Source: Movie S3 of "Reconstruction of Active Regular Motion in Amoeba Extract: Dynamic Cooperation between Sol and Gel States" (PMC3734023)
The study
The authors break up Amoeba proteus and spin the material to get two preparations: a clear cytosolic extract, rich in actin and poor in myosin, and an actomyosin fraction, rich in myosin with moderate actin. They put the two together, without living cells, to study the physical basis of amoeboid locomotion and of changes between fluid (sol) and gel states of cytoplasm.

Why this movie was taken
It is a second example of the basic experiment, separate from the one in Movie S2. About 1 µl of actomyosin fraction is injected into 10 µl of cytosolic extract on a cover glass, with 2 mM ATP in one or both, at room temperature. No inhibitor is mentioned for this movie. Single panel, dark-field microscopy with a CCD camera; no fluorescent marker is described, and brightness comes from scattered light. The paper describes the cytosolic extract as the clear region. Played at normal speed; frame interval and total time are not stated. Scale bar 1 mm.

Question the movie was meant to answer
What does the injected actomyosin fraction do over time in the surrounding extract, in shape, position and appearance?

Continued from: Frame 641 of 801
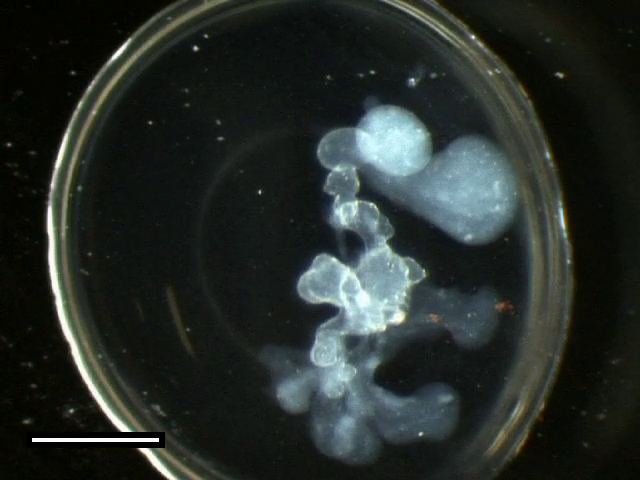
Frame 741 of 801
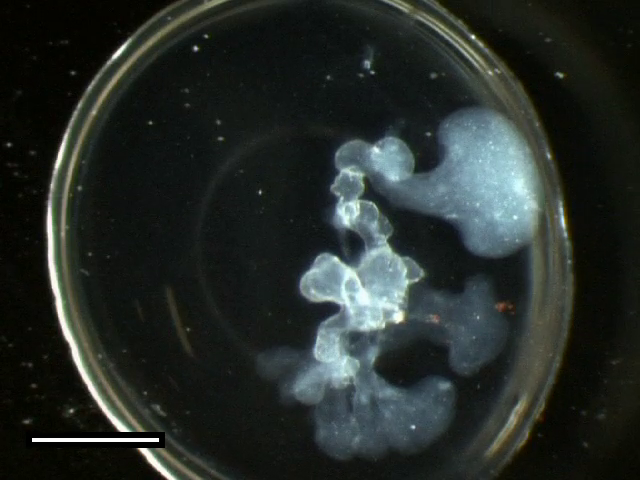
The leading lobe has run into the drop's edge and now spreads along it while the side ball empties. The front gains only about 0.15 mm, whereas the lobe widens from about 0.8 to 1.2 mm, growing two rounded shoulders on a narrowing stem. The shallow margin probably blocks advance, so incoming sol stretches the skin where it can still yield. The ball shrinks steadily from about 0.6 to 0.3 mm and dims, supporting transfer into the lobe through their shared base. Its contracting rim probably supplies much of the pressure.

The old source lobe shifts about 0.1 mm toward the filled lobe, perhaps pulled by the contracting stem. A particle moves another 0.35 mm away, consistent with displaced extract. The faint pouch on the ball never inflates and frays, so it was probably a leak.

At the opposite end, the husk-flank pouch also spreads sideways near the edge, while two pale lobes fill the cleft between them, suggesting weak flow continues.

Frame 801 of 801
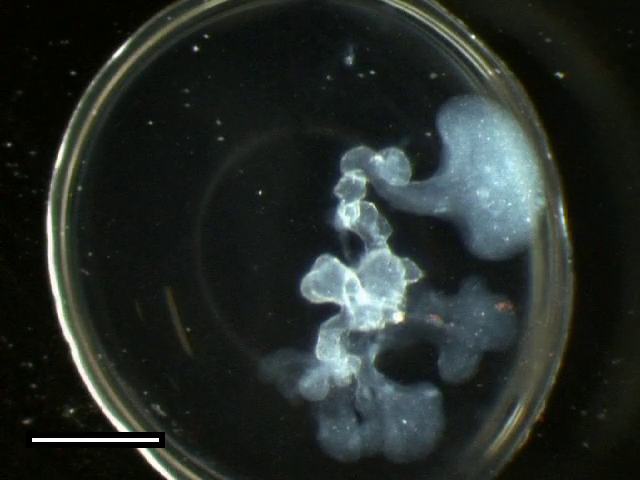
The leading lobe is still fed by sol streaming through a gelled stem. A pale patch travels about 0.45 mm along the stem into the lobe in some 30 frames, while a bright streak on the stem's margin creeps about 0.07 mm the opposite way. That contrast supports a fluid core inside a slowly contracting rim, like endoplasm inside ectoplasm in a living amoeba: the rim draws back while the sol goes forward. The stem narrows steadily, and the side ball shrinks only slightly, to just under 0.3 mm, so the contracting stem itself probably supplies more of the flow now.

The lobe spreads along the drop's edge by another 0.1 mm, without breaching. Blocked advance and falling supply could both explain this.

At the opposite end, the husk-flank pouch divides into blunter lobes, while a neighbouring lobe draws in about 0.1 mm and a gap opens beside it, consistent with local contraction. The old husks barely change, probably spent gel. Without membrane or cells, repeated contraction and skin failure have moved the fraction forward, leaving that chain behind.

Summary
Contracting actomyosin appears to drive fluid sol through weak spots in a gelled rim, without membrane or cells. Myosin probably supplies the pressure, and new skin probably gels where the fraction meets actin-rich extract. Real time is unknown, so times are frames.

The original mass empties into a broad lobe (frames 41–95), which feeds two more lobes by frame 131. The larger breaches into a dome and an outer bulge (142–181). The dome fails in turn (202–213), and its winning knob becomes the leading cap (239–319), while the outer bulge drains back toward its source and the spent shells are drawn about 0.35 mm toward the cap (183–303). Successive bodies advance toward one drop edge, forming the wide lobe of frame 475. Material then escapes sideways into a ball (495–515) and a paler lobe from the same source (511–641), which reaches another edge and spreads along it (641–801). Source bodies shrink into thin-rimmed husks. Weaker outflow continues at the opposite end. By frame 801, a chain of husks trails the lobe, which is fed through a narrow stem.

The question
The injected fraction changes from one dense mass into a branching chain of lobes, each filling as its source empties. Its main reservoir relocates by more than 1.5 mm in a straight line, along a longer, turning path. The expelled material stays sharply bordered at first, and drained bodies become clear, bright-rimmed husks. Movie S2, another preparation in the same study, shows the same serial outflow and rimmed remnants.

The movie answers clearly for shape and position (frames 1, 181, 319, 475, 801) and for the husk-forming change in appearance (181, 319, 801). It answers only partly for mechanism: sol and gel are inferred from moving and resting granules. One granule rides into the dome, slows at its flank and stays there (137–213), and at the end sol streams forward through a stem whose margin creeps back (741–801). No control here tests myosin, actin or ATP dependence.

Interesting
1. Lobes can drain backward. Granules in the outer bulge move back to its base while it shrinks, dims and the cap fills (225–285). The side ball also empties toward its base, but there a visible lobe fills nearby (603–741). Compartments may share pressure, with the weakest outlet winning. Confidence is high for reversal in the outer bulge, moderate for the ball and for shared pressure. Measuring pressure in two connected lobes, or opening one with a needle, would test it.

2. Breaching may have a threshold. A nub grows slowly from frame 404, then inflates abruptly after 410. In cells, bleb expansion is reported to need a threshold cortical tension (PMC3989058), attributed to membrane resistance; here, without a membrane, the gel skin itself may resist until stress or weakening reaches a limit. Confidence is moderate. Pricking the rim locally, or varying actin cross-linking while measuring the delay, would test this.

3. Spent husks keep their shape after draining, although they are displaced and contraction continues elsewhere. They may have lost myosin or ATP access, or become too cross-linked to contract. Confidence is high for the persistence, low for the cause. Labelling actin and myosin, then adding ATP or a severing protein such as gelsolin to husks, would separate these possibilities.

